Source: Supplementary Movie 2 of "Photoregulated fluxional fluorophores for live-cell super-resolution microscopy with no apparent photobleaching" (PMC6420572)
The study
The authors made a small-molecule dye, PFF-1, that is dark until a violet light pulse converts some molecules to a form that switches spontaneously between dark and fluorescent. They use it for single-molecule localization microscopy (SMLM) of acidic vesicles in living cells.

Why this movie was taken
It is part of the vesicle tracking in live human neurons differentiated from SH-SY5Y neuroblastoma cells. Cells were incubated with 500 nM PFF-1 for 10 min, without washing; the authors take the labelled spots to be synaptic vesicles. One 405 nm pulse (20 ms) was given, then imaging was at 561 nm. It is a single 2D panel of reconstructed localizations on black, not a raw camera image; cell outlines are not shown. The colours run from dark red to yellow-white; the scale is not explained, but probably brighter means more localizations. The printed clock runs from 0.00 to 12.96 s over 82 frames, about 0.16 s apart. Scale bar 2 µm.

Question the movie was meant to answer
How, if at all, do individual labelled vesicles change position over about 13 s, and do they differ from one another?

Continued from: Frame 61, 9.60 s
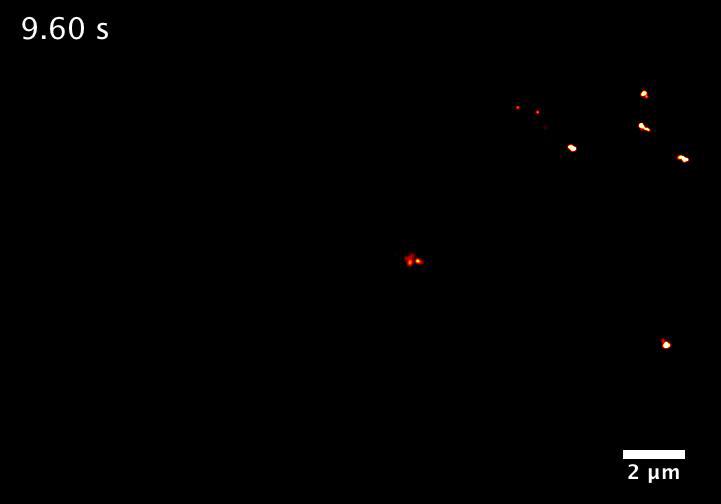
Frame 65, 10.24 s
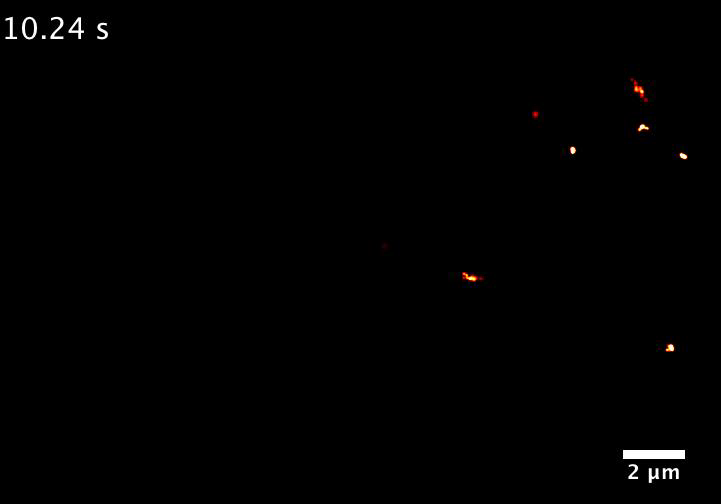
The isolated vesicle is now in its steadiest fast run. It advances about 1.9 µm in 0.64 s (roughly 3 µm/s) in four similar steps of about 0.45–0.55 µm, heading roughly toward the lowest vesicle. Such even pacing on a nearly straight line, without the earlier pauses, points to engaged motors meeting little opposition on one microtubule track, though this motion cannot tell kinesin-3 from dynein. Its localizations narrow across the path and spread about 0.75 µm along it, so motion during each snapshot explains the stretching. It does not explain all of the spread: while this vesicle stood still at the start it already covered about 0.5 µm, more than the held dense vesicles. A larger endosome or lysosome therefore remains possible, as does poorer localization of a dimmer or slightly out-of-focus vesicle.

The streak stays about 0.5 µm long for most of the interval, then reaches about 0.9 µm and breaks into dimmer spots in the last 0.16 s. So abrupt a change fits blinking neighbours or molecules lighting up along a tubule better than a travelling vesicle. The lowest vesicle moves back about 0.2 µm, as a slack tether would allow. The close pair, still one compact patch, and the other dense vesicles stay confined.

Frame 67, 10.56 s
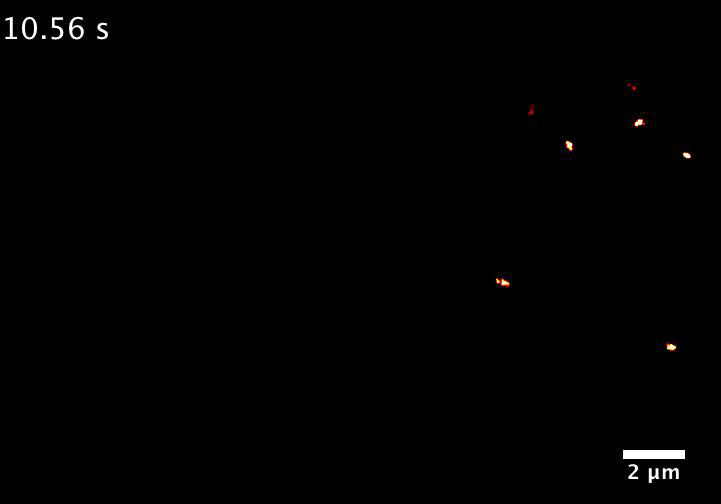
The isolated vesicle's fast run continues with little sign of opposition, covering about 1.05 µm in 0.32 s (roughly 3.2 µm/s) in steps of about 0.6 and 0.45 µm. It still heads broadly toward the lowest vesicle. Together with the previous interval, this makes about 3 µm without a pause, so processive motors pulling along one microtubule remain the best explanation. Its localizations shorten from about 0.7 to 0.5 µm, but this sparse signal cannot show whether it is slowing.

The streak does not keep its new length. Its signal shrinks to a short piece nearer the close pair, with one faint spot beyond, then to two faint spots near the opposite end, all within its former extent. Blinking along a tubule or among neighbours fits this.

The close pair and the dense vesicle nearest the faint row both shift about 0.2 µm in a similar direction, while the far-edge vesicle moves about 0.1 µm the other way. A shared local movement of the cytoplasm is possible, but stage drift is unlikely. The lowest vesicle barely moves.

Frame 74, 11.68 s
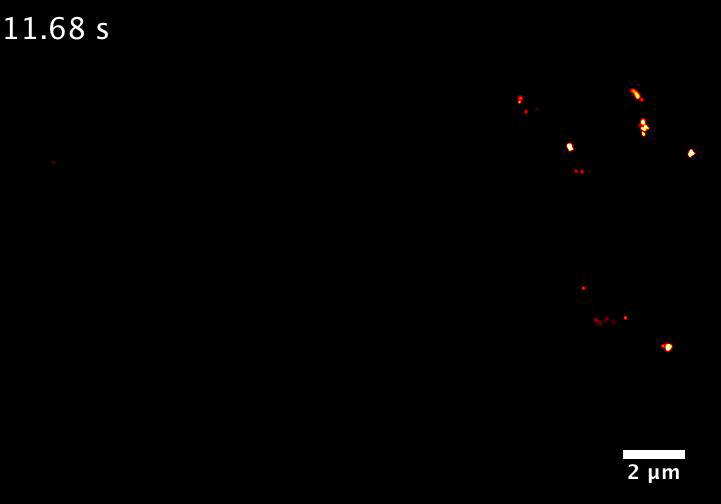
The isolated vesicle keeps up its fast run, so motors are probably still pulling it with little opposition. It covers about 3.7 µm in 1.12 s (roughly 3.3 µm/s) on a nearly straight path toward the lowest vesicle, with no pause or reversal. Added to the previous two intervals, this makes about 6.7 µm at a nearly constant average speed, so the earlier shortening of its signal did not mark slowing. Its last step looks shorter, about 0.4 µm, but its centre is now uncertain.

As it travels, its signal dims and breaks into sparse spots up to about 1 µm apart, twice a typical step. Motion cannot explain all of that; loss of active dye or drift out of focus is likelier. Dimming on the move gives no evidence of vesicle fusion or stopping.

The streak regains its signal, then extends outward from the close pair: between about 10.7 and 11.4 s it grows to roughly 1 µm, its far spots appearing up to 0.5 µm beyond its usual end, before only the original stretch remains lit. A vesicle making a short excursion, or an acidic tubule extending or blinking along its length, could do this. The close pair, one compact patch for most of the interval, spreads into a column about 0.5 µm long, while the dense vesicle nearest the faint row stays put. This weakens the shared cytoplasmic movement I suggested. The lowest vesicle stays confined; the far-edge one creeps about 0.15 µm.

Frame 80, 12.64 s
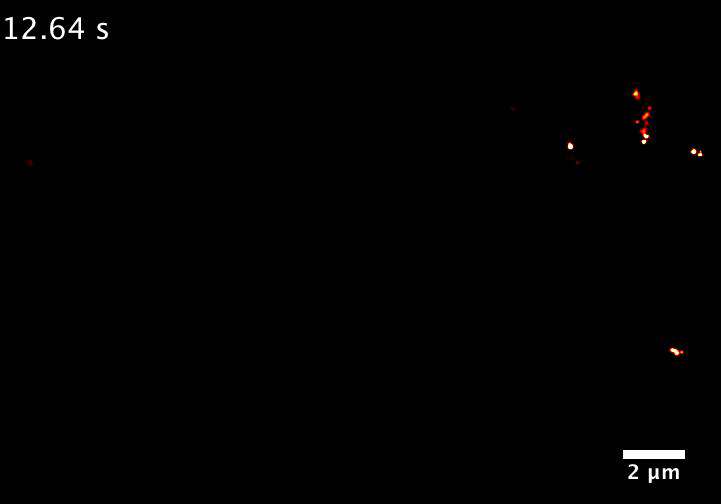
The isolated vesicle's run drops out of view, so its fate is unknown. It moves roughly 0.5–0.7 µm further on its old heading, reaching about 1.4 µm from the lowest vesicle, then gives no localizations there from 12.00 s. Following steady dimming, exhaustion of active dye or drift out of focus is likelier than a biological end such as fusion. At its recent pace it could have reached the lowest vesicle by about 12.3 s, but that vesicle does not clearly brighten. Its later creep of about 0.3 µm away matches its earlier excursions on a loose tether, so it is weak evidence of contact.

The close pair, first compact, spreads over about 0.8 s into a broken column about 1.1 µm long, extending toward the streak and dimming. Vesicles separating again or a stretching tubule could do this, as could blinking neighbours; it again argues against fusion. The far-edge vesicle ends as two spots about 0.2 µm apart, while the dense vesicle nearest the flickering faint row stays put.

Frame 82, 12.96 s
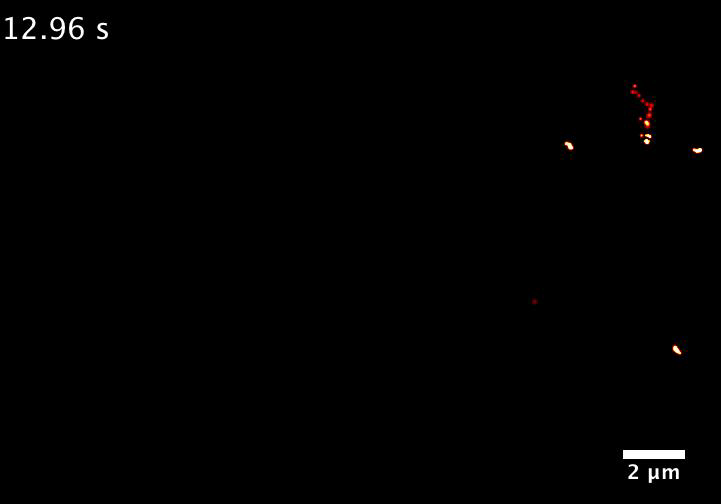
The vesicle population ends as mixed as it began: the held vesicles stay confined over this short interval and the travelling one remains unseen. The lowest and far-edge vesicles and the dense one nearest the faint row keep their positions within about 0.15 µm, consistent with tethering or caging. The far-edge vesicle's two spots join into one patch, so they need not have been separate vesicles.

A faint spot appears once, about 5 µm from the lowest vesicle and within about 0.25 µm of the traveller's earlier route. If the traveller made it, it would have had to reverse by about 3 µm while dark, so another dim vesicle on the same path is likelier.

The close pair's column now joins the streak through a bent chain of dim spots about 1.8 µm long, while its base stays bright. A flexible acidic tubule fits, but neighbouring vesicles or one shuttling between them remain possible.

Over 13 s, then, vesicles differed sharply. One travelled roughly 19 µm in fast and slow phases, probably motor-driven. The lowest vesicle and the one nearest the faint row ended only 0.3–0.4 µm from where they began, while the far-edge vesicle crept about 1 µm, too far and too steadily for a short fixed tether.

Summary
V-ATPase acidifies these vesicles, and PFF-1 marks them. From other work, motors carry vesicles along microtubules while tethers or crowded cytoplasm hold others. Both behaviours seem present here. One isolated vesicle stayed within about 0.2 µm until 2.1 s, then ran at 2–3 µm/s. It paused near 4.0 s, resumed, slowed to about 1 µm/s from about 5.4 s, and stalled briefly near 7.0 s. It sped up unevenly after about 8 s and held about 3 µm/s from 9.6 to 11.7 s. It travelled roughly 19 µm before its signal vanished near 12.0 s, probably through loss of active dye or focus.

The dense vesicles moved far less, and not all alike. Over 13 s the lowest vesicle and the one nearest the faint row shifted 0.3–0.4 µm net. The far-edge one crept about 1 µm, most of it before 4 s and the rest later, so "confined" suits it only over short times. The close pair came together by about 4 s, tightened into one compact patch by about 6 s, and from about 11.5 s spread into a column that ended as part of a dim chain reaching the streak. The faint row flickered in place.

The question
The movie answers this partly. It shows clearly that vesicles differ: between 0.00, 3.68, 5.92 and 9.60 s one vesicle advances about 12.5 µm, while the dense vesicles wander about 1 µm or less. Their displacements differ in direction and their steps are uncorrelated, so stage drift cannot explain them. The run's length and steady heading, especially from 9.60 to 11.68 s, make motor transport likely, with changes of speed and pauses. The movie does not show which motor acts, what holds the others, whether every spot is a synaptic vesicle, or where the traveller ends. With one clear traveller, it cannot say how common transport is. Blinking leaves the row, streak and chain ambiguous, and the merged pair cannot be read as fusion.

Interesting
1. The traveller switches between lasting speeds of about 1 and 3 µm/s. This could reflect opposing motors, changing motor number or drag. I am confident of the speeds, not the cause: axonal endosomes span 0.25–5 µm/s (PMC4674899), so speed alone does not name the motor. Kinesin-3 or dynein inhibition, nocodazole and labelled microtubules would test it.

2. Faint single-snapshot spots trace the traveller's route. Of 73 away from the main groups, 67 lie within 1 µm of it, a band covering only about 15% of the field, and most of these appeared before it passed. They probably mark dim vesicles, or dye held inside one unseen neurite, making this a shared transport path. I am confident of the alignment, less sure what each spot is. A membrane or tubulin stain, with longer tracking, would test it.

3. The close pair converges, then a chain about 1.8 µm long links it to the streak at 12.96 s, after the streak briefly extended the other way near 11 s. This could be a flexible endosomal tubule, or neighbouring vesicles blinking. My confidence is low. Imaging with a continuously bright membrane marker, Rab5/Rab7 or synaptophysin labels, and correlative electron microscopy would separate these.

